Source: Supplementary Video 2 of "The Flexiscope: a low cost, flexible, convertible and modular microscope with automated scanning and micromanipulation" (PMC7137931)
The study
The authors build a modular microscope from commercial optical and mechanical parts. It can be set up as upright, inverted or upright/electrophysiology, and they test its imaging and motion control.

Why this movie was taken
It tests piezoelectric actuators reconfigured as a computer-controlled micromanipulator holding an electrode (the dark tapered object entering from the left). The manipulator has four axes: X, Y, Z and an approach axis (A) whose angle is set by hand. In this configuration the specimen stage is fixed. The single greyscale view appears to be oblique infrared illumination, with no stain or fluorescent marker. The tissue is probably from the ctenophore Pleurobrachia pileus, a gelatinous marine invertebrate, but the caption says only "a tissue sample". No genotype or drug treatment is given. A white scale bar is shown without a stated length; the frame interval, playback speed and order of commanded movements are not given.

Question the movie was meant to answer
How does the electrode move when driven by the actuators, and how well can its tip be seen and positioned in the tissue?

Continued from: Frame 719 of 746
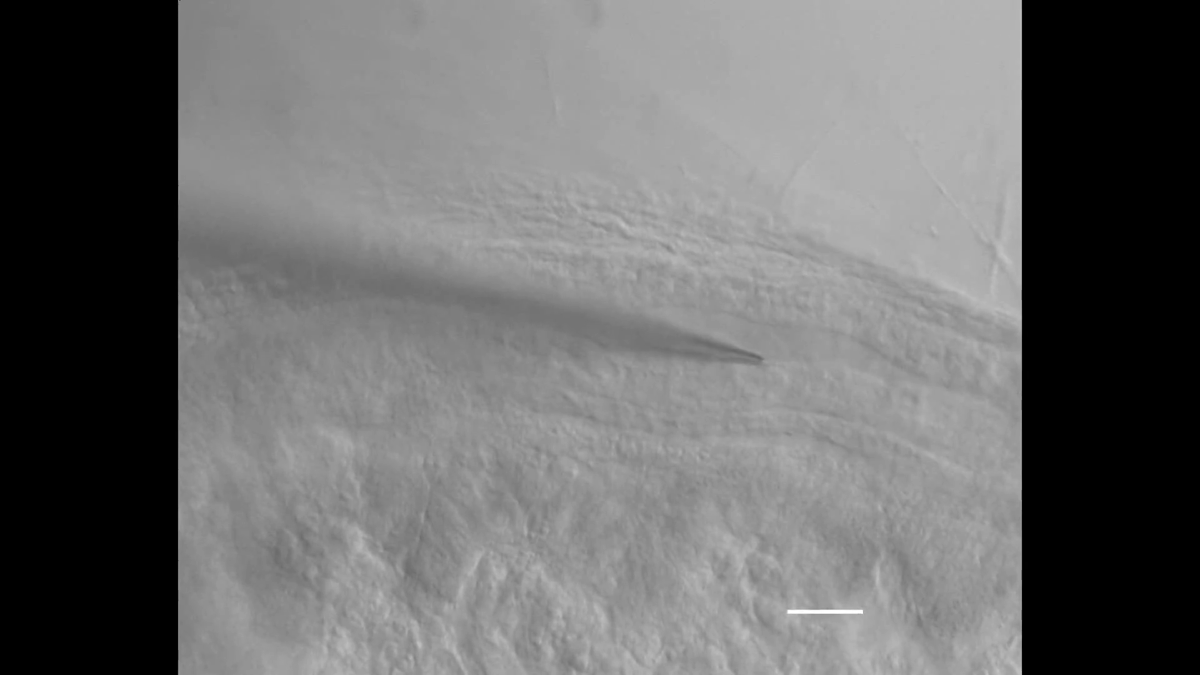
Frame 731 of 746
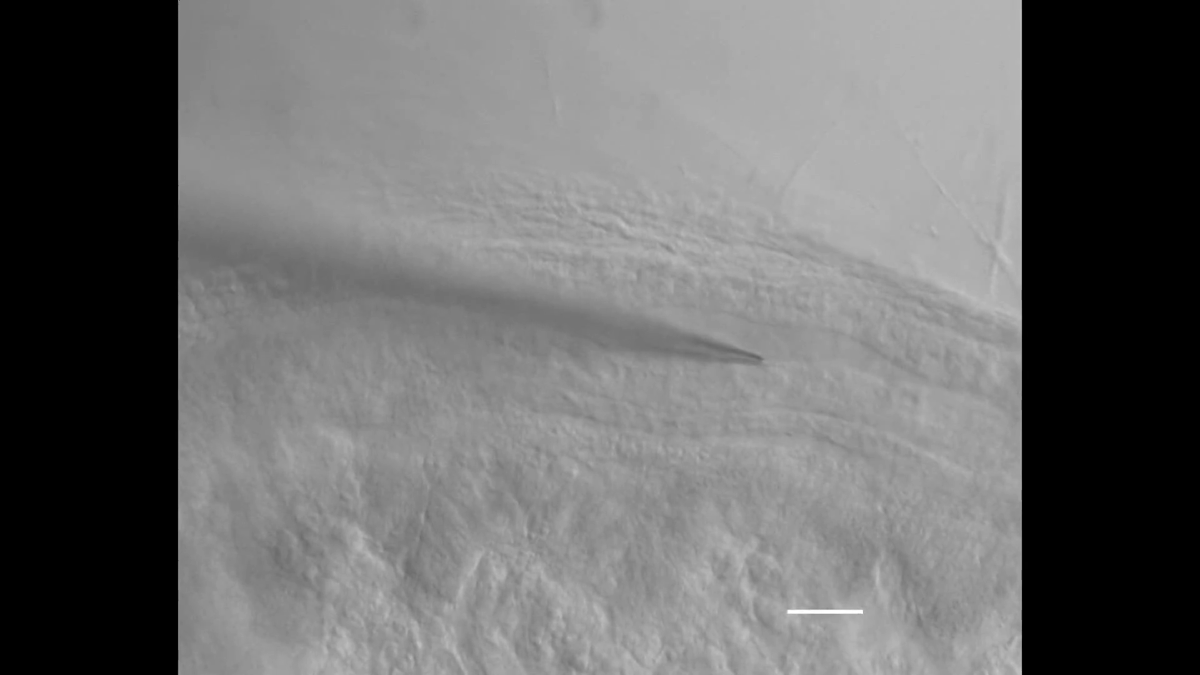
The tissue and the electrode both stay still through this short interval. The tip keeps its place over the smooth strip, and the strip's borders, the flanking strands and the landmarks in the granular cell mass hold their positions, with no shortening, dimple or delayed recoil. The last withdrawal step has therefore ended, and the tissue shows no measurable rebound toward its first position during the rest.

For a recording, this is the condition a cell membrane needs: glass and tissue fixed relative to each other. The pause is too brief to show that it would last as long as a recording. It cannot show whether the tip still touches the tissue, because contact is revealed only when the glass moves. The small offset that remains in the tissue may be held by the glass or may simply be where the piece settled, and the stillness of the probable muscle fibres says nothing about whether they are excitable.

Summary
The tissue, probably ctenophore, combines a granular cell mass, parallel strands that may be muscle or epithelial folds, and fine processes crossing a clear zone that may be mesoglea. From frame 77 to 159 tissue and electrode were nearly still. The electrode then advanced in five short steps with rests between them, reaching about 0.36 scale bar by frame 447, and withdrew in five similar steps by about frame 665, staying steady to frame 731. The tissue moved with every step. At full advance the tissue just below the tip had been carried about 0.15 scale bar and tissue far away about 0.09, with the displacement greatest at the glass. It held during rests, moved back almost one-to-one with the first withdrawal step, and then mostly recovered. This pattern indicates partial mechanical contact: a compliant gel and its cells are dragged by glass that also slips past them. Whether the tip pressed on the surface or entered the tissue is not shown. Deformation and recovery look passive; no separate contraction was visible, and excitability was not tested.

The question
The movie answers this partly. The tip moves in repeatable steps of about 0.05 to 0.07 scale bar, mostly along the electrode's axis, with a small abrupt sideways jump at frames 445 to 447. The out and back series makes commanded motion likely. The return did not retrace the path exactly: the tip finished within about 0.05 scale bar of its start along the axis and just under a tenth to one side. The tissue also ended 0.04 to 0.06 from its first position, so part of this may be drift of the whole preparation. The tip stays visible throughout, softest near frame 447. Positioning relative to tissue differs from positioning in the field of view, because the tissue follows the glass; in mouse brain, a pipette likewise displaces its target (PMC5584670). Without commands, or length and time scales, separate axes, speed and precision cannot be given. Reaching or recording from a chosen cell is not shown.

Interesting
The distant tissue follows each step too, by about a quarter of the tip's full travel. The whole loosely held piece may be sliding, or small movements of the microscope or focus under oblique light may add a shared shift. I am fairly confident that the extra movement near the tip is real strain, less so of the shared part. Repeating the steps with the tip lifted clear, with beads in the gel and on the dish, would separate them.

The tissue returns to its starting place along the axis by frame 637 while the tip is still about 0.1 scale bar ahead. This hysteresis suggests rubbing contact with slip, with moderate confidence. Optical sections with a dye-filled electrode would show whether the tip slides over the epithelium or through mesoglea.

The fine processes in the clear zone branch and cross. In *Pleurobrachia*, mesogleal muscle fibres branch at their ends where they attach to the epidermis or meridional canals (PMC3502136), so muscle is a reasonable guess, with low confidence. The smooth strip with two borders could be a canal, muscle bundle or fold. Phalloidin, nerve markers and dye injection would distinguish these.

